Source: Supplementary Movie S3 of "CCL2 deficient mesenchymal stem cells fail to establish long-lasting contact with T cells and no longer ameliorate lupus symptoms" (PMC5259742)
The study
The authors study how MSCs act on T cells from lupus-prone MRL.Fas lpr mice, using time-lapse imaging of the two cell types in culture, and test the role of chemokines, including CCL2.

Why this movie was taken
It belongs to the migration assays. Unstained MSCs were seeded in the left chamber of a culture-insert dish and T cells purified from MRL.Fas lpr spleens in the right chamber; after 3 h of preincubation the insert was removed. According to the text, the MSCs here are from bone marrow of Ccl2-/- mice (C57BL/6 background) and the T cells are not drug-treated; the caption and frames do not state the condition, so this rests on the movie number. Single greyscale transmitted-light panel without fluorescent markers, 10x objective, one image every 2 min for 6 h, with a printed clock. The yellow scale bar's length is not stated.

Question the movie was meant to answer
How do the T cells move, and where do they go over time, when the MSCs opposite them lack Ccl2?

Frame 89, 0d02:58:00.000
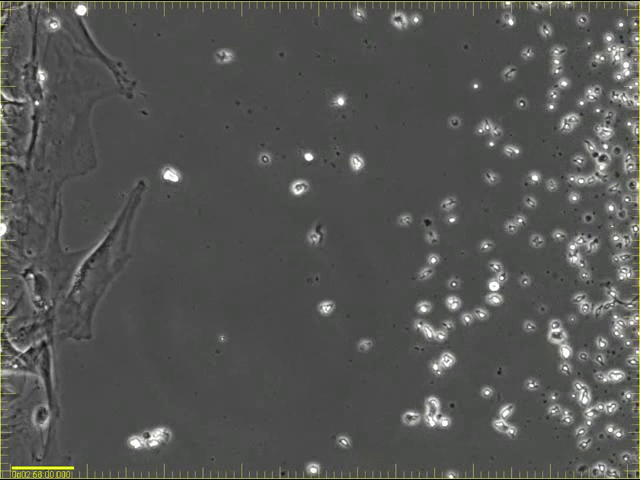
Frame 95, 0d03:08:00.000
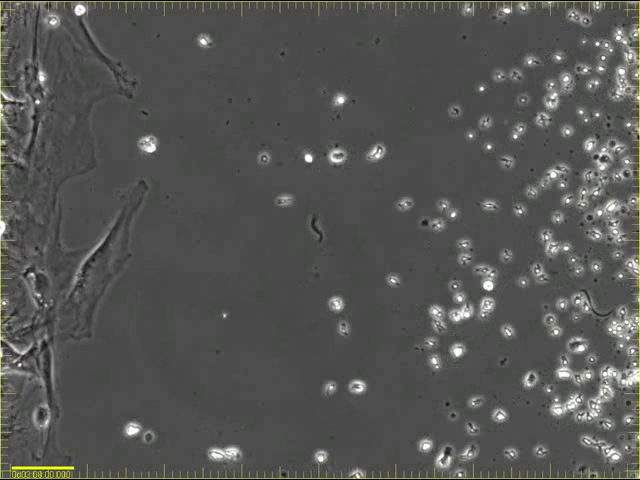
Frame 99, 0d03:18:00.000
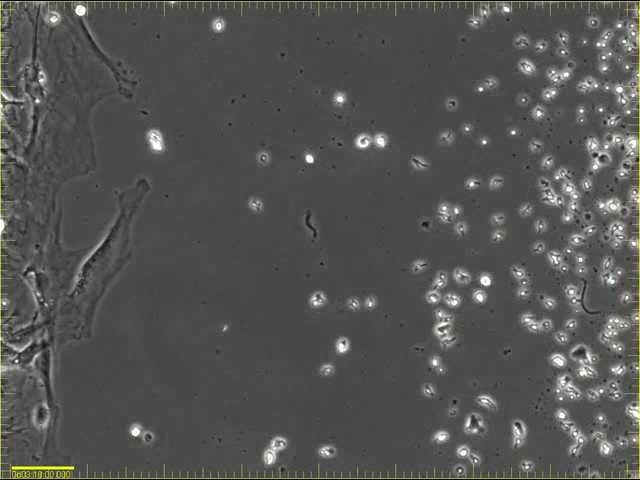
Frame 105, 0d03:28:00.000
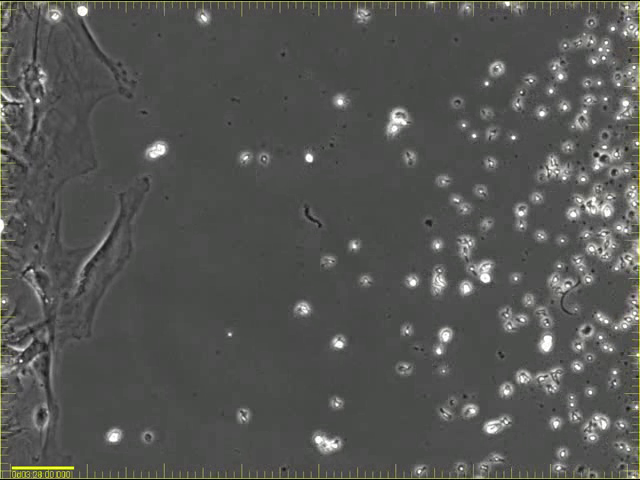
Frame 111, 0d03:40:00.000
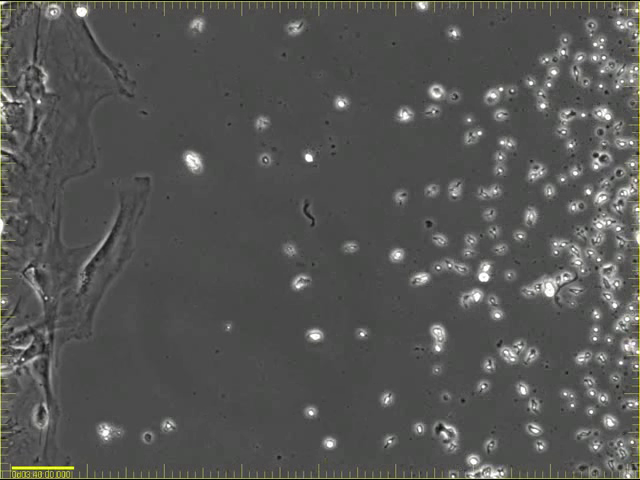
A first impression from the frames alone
T cells appear to tow a fibre into the gap, often with a bright cell at its leading end. Seen: the fibre re-enters from the T-cell edge and is carried about a third of the field width toward the MSCs over about three hours. It swings and bends on the way. In most sampled frames from about 119 to 173, a bright cell or small group sits at its lower, gapward end. Its net inward travel looks larger than the average inward shift measured for T cells. Inference: polarised cells gripping one end could exert net traction, or cells attached on both sides could bias the fibre toward emptier space. The notes mention pulling but not this persistent end or the excess over average drift. Whether it is one cell is not established.

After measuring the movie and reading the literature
A stray fibre moves in bursts with cells
One loose fibre among the T cells travelled about a third of the picture width into the empty gap, mostly in two short bursts with cells stuck to it, which fits motile cells dragging whatever they adhere to, although traction was not tested.

What cannot be shown comes first. This movie does not test adhesion, traction or cell identity. A test of whether the cell moves before the fibre was unresolved (4.7 against 4.3 px). All of this concerns one fibre in one movie; none of five other movies opened gave a clear repeat.

The fibre is real and does travel. It lies at the T-cell edge at the start, leaves view, and a similar fibre re-enters at about frames 71-75. Between frames 91 and 177 its midpoint moves about 203 pixels toward the MSCs, a third of the field, in 172 minutes. Images are repeated in pairs, so the true sampling is 4 minutes.

The first reader is right that a bright cell is usually on the gapward side: 25 of 29 images from frame 121. Two corrections matter. The cell sits at a bend with a short free arm beyond it, not at the tip. And travel is not steady: two bursts, frames 113-121 and 147-157, supply 131 of the 203 pixels. The first accompanies a cluster; the second mainly one bright cell. In frames 121-133 and 157-177 a bright cell is attached and the fibre barely advances.

Flow is an unlikely cause. A shorter fibre in the gap, with few cell contacts, drifts upward at about 0.7 pixel per minute and slightly away from the MSCs, while a fixed object stays put. So fibres can drift here without cells, but not in this direction.

From frame 121, 23 of 28 steps point toward the attached cell, the top rank among 28 shifted pairings (p = 0.036). Before frame 121 the count is 7 of 14, which is chance and fits a many-cell tug. The towing reading is therefore restricted to the later part.

The excess over mean T-cell drift exists: about -115 pixels against about -18 in 112 minutes, with a tracker that under-counts fast cells. It is not remarkable: one lone bright cell with no fibre covers about 230 pixels leftward in 56 minutes, at a speed like the fibre's bursts.

Figure 5, which shows this experiment, and the text and supplement passages searched do not mention the fibre. Cargo hauling by amoeboid cells is established in Dictyostelium. What is left is a single example with a flexible fibre in a T-cell culture: true observation, partly supported interpretation, ordinary mechanism as the best guess.

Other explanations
1. Many unsynchronised cells push, pull and collide, with crowding biasing the fibre toward emptier space: about 22%. For: 7 of 14 steps toward the cell before f121; the first burst (f113-121) comes with a multi-cell cluster; a bright round non-crawling object is also displaced, (-36,-108) px over the movie. Against: from f133 the fibre is at the sparse front with mainly one cell, and 23 of 28 later steps point to it.
2. Passive flow or stage drift: about 3%. For: the short fibre drifts without cells. Against: it goes up and slightly right; a fixed ring does not move.
3. The bright cell is a passenger on a fibre moved by something else: about 5%. The before/after offset test cannot exclude it, but no other mover is evident in f155-157.
4. A special leading-end grip: not required. The bend position persists through stalls, and n = 1.

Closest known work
PMC6364505 (opened, passages only): Dictyostelium cells adhere unspecifically to particles and carry them; single cells move objects up to about five times their own size, and groups move 100-250 micrometre objects; the authors point to leukocytes as a future use. Same: amoeboid cells haul adherent inert cargo. What is left as new here: a flexible debris fibre in a mouse T-cell culture, one example, mechanism untested.
PMC5668372 (not opened, abstract only): platelets pull and kink attached fibrin fibres; no crawling transport.
PMC12557527 (not opened, abstract only): cell traction on deformable fibre arrays; no free cargo.
Six queries, which match titles and abstracts only, found no paper on a T cell towing a free fibre.

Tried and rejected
Automated fibre segmentation printed nothing at first and then lost the fibre in many images because cell halos cut it; hand annotation was used instead. Automated following of a lone bright cell jumped to neighbours and was replaced by direct viewing. Template tracks of the dark dot and the ring at (338,147) fell to low correlation and were not used. Stage drift and free flow were rejected as main causes. Steady towing was rejected. The direction test is weak, at chance before f121, and used only as support.

